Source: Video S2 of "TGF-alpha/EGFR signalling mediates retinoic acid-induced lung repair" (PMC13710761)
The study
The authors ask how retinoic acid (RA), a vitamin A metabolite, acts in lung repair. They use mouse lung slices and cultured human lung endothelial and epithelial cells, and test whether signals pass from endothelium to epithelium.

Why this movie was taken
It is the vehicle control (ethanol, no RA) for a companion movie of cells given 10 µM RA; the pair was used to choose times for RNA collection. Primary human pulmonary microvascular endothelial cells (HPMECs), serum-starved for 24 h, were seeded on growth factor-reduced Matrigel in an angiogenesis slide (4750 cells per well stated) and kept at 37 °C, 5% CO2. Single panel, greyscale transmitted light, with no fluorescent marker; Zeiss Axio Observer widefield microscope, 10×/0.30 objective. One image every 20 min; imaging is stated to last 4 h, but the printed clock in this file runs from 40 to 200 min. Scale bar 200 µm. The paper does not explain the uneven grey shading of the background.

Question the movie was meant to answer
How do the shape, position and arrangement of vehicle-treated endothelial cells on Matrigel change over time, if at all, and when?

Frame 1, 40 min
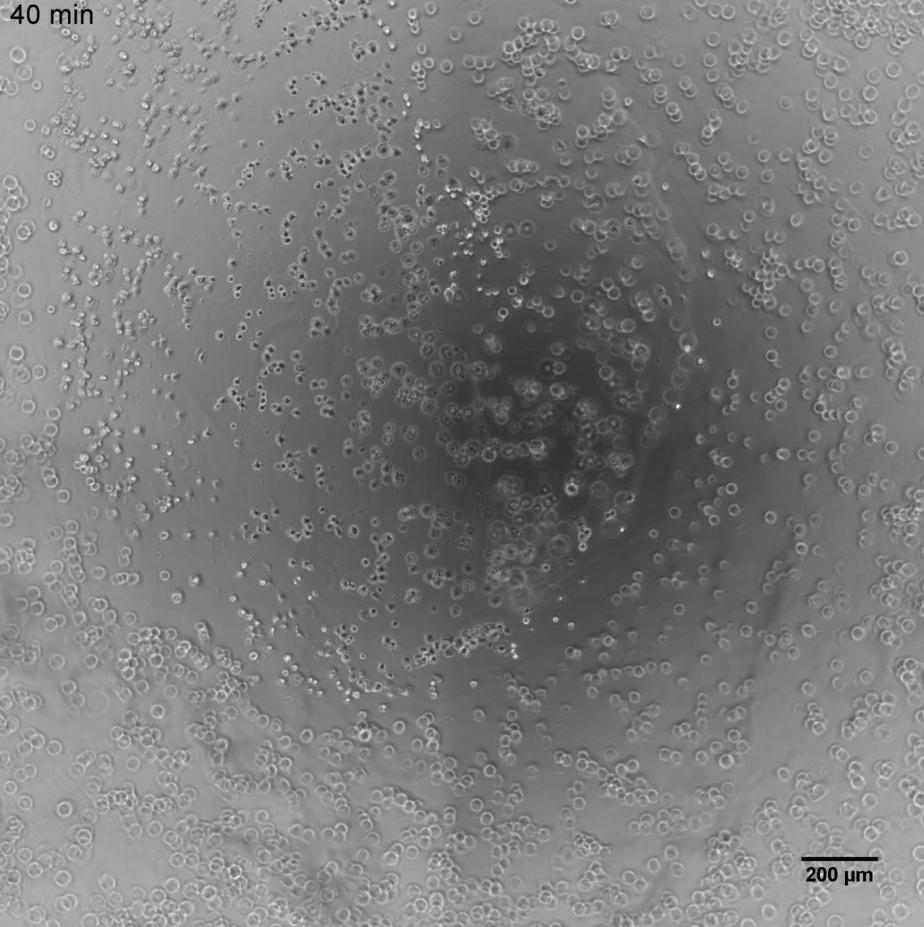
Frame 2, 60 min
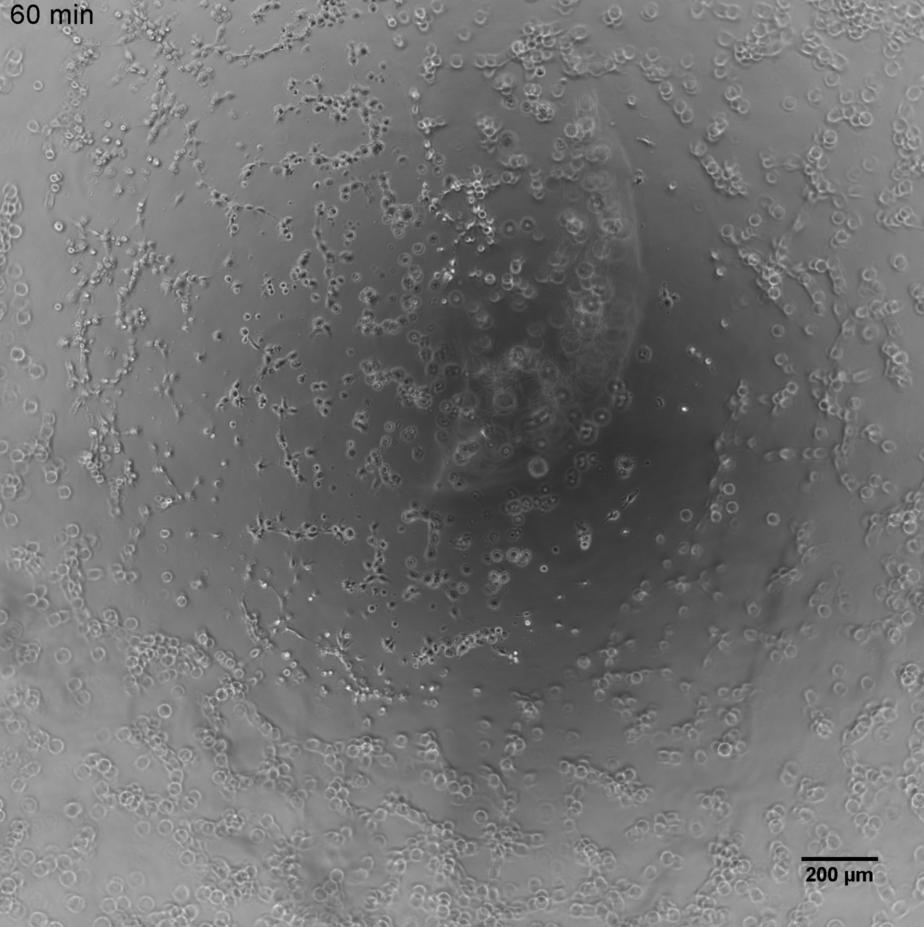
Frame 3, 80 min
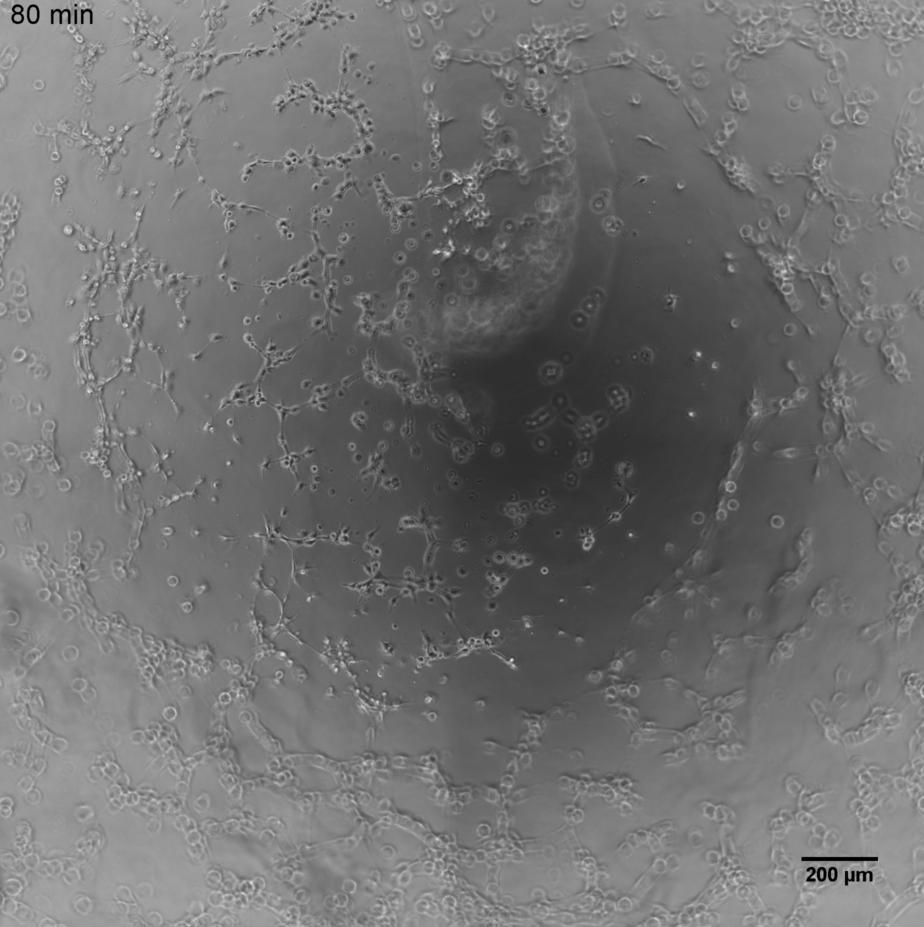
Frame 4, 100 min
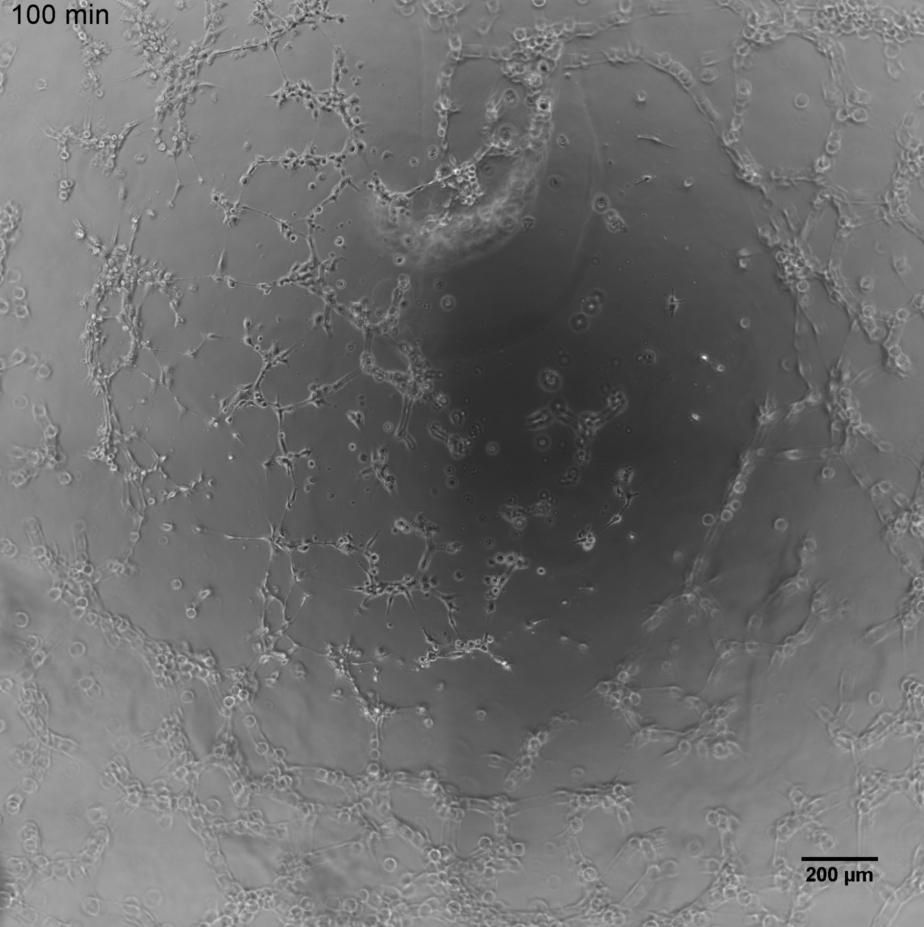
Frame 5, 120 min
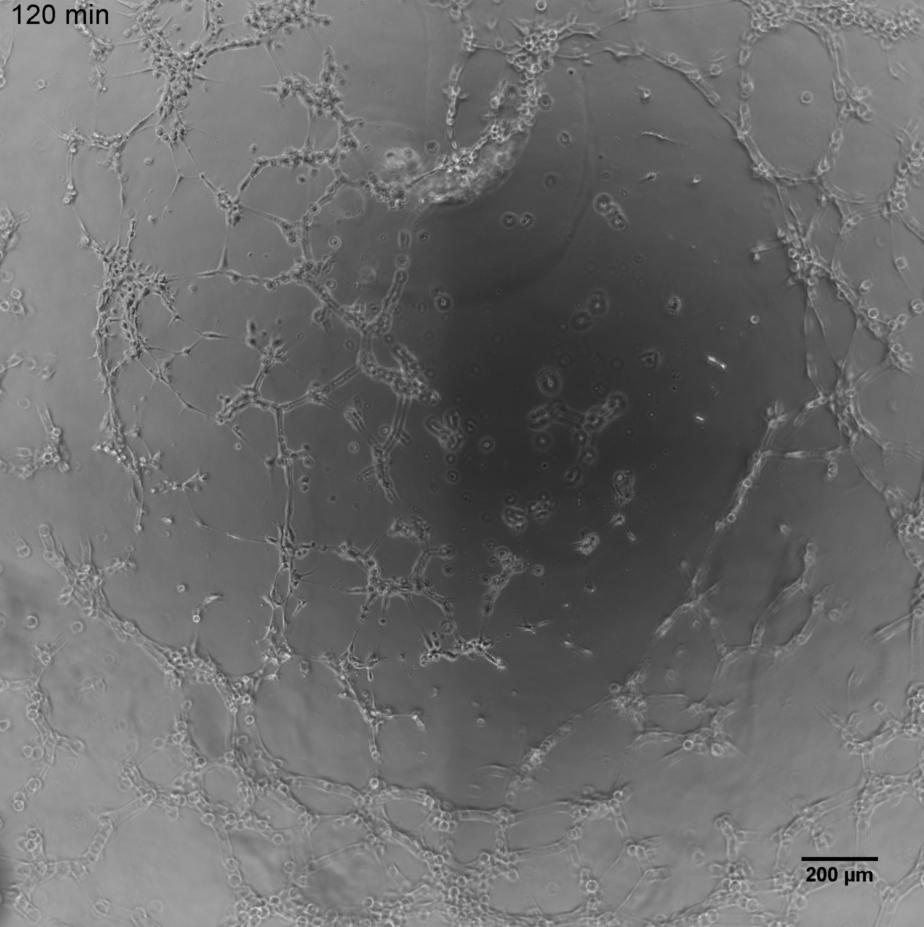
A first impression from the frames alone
The fastest recoil comes before a connected network exists. Seen: the mass has already withdrawn by nearly 300 µm at 60 min and moves fastest between 60 and 80 min, while many cells in it are still round and the flanks hold only short chains. It slows as cords mature. Inference: if cord tension drove the recoil, pulling should strengthen as cords form; the opposite order favours stored gel stress being released, perhaps triggered by early single-cell traction.

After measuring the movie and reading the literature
Gel layer peels back early; cause untested
In one well, what looks like a loose layer of gel carrying round cells drew back by several hundred micrometres, mostly before the nearby cells joined into a network, but this timing cannot tell whether the cells pulled it or the gel was already under stress.

What is missing comes first: no inhibitor, cell-free well, gel marker or image before 40 min exists, so the cause of this movement cannot be tested here. It was seen once, in one well, and not in the one other movie.

The central mass is not simply a crowd of cells. It looks like a raised, wrinkled layer with a refractile rim, carrying many round cells. From 40 to 120 min its rim draws to the upper left, and the band of cells narrows and becomes part of a cord. That the layer is Matrigel is inferred.

The first reader's order of events is broadly right, but not the exact peak. On 7 of 7 hand-traced rays the rim is fastest at 60-80 min; a windowed detector agrees on only 1 of 4, because the frame 1 rim is faint and the leading feature changes. The safe claim is that the rim moves fast between 40 and 100 min and slows by 100-120 min (7 of 7 traces). 'Nearly 300 µm by 60 min' holds on 2 of 7. Connection of the cells outside comes later: the largest component is about 5% of textured area at 60 min, 8% at 80 and 20-22% from 160 min.

The inference does not follow. It assumes pulling must grow as cords mature. Published work shows early pull: endothelial cells recruit Matrigel while the network forms (PMC6327038), and wounds in cell-covered Matrigel open at once, faster with more cells (PMC6834294). A loose flap could thus withdraw before any cord exists.

My own measurements do not prove cell pull either. Ordinary cells speed up only slightly early on, are slow at 40-60 min when the rim is already fast, and move 10-20 times less than the rim. Much of the sheet's interior hardly moves, so I dropped the claim that the whole sheet contracts; peeling or rolling from its edge fits as well. Of 24 matched features left behind the rim, only 13 moved under 30 µm in the next step, so sliding over a still layer is only partly supported. Prior stress in the gel, alone or mixed with cell pull, stays open.

Two cautions for users of the movie. The supplement prints the cleared end state as the vehicle example beside RA, so visual comparison of these two wells is confounded; the paper's counts come from other experiments. And the 120-140 min step has doubled cell motion in 2 of 2 movies, while the '4 hours' snapshots are stamped 200 min: time is probably missing.

This is best filed as one case of early Matrigel tearing or peeling, a known mechanical kind.

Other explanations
1. Passive release of gel stress present before the cells pull (first reader): about 17%. For: large, in 1 of 2 wells, smooth rim, mostly before cords. Against: lasts over an hour; interior nearly still rather than sharing a recoil; a 60-80 min peak, if real, is late for passive recoil, but release time is unknown and peeling could be gradual. 2. Mixed: casting or pipetting flaw with some prestress, plus cell pull: about 20%; inseparable here. 3. Convection, floating film or meniscus: about 7%. Against: lasting, slowing motion to an anchored side. 4. Focus, stage or display artefact: under 1%; drift 1-4 px. 5. Pull by a mature network as first driver: unlikely, since connection comes later, though short local chains attach by 80 min.

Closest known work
PMC6834294 (opened) is nearest: cells, including human microvascular endothelial cells, tear and plastically remodel the cell-Matrigel composite; punctured wounds open at a density-dependent speed; hole expansion is myosin-dependent. Same: cells and matrix withdraw from a cell-free area before and during network formation. Different: imposed puncture or many holes there; here one spontaneous large flap, lung endothelium, no perturbation. PMC6327038 (opened): HUVEC recruit Matrigel as the network assembles; actomyosin dependence was shown on synthetic fibres; no peeling sheet. PMC4263020 (opened, passages): thick gel meniscus and cell pooling; no recoil. Left as new: one example of a large flap peeling in a vehicle well, with its time course.

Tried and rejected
Phase correlation gave near-zero drift, perhaps held by the burned-in overlay; replaced by patches away from it. Rim detector jumped between band, rim and bystanders; kept as contrary evidence. First cell tracking was inflated by stage shift (companion 49.9 µm). Companion and in-sheet connectivity were uninformative: the threshold joined most texture from the first frame. My claim that cells left behind 'stay still' was tested and narrowed: of 43 features in newly uncovered ground, 24 matched in the next step and 13 of those moved under 30 µm (12 of 17, 1 of 2, 0 of 5 by interval); the rest moved 34-108 µm or were unmatched, and may include rim or debris. My claim that the whole sheet compacts was dropped: much of its interior hardly moves.

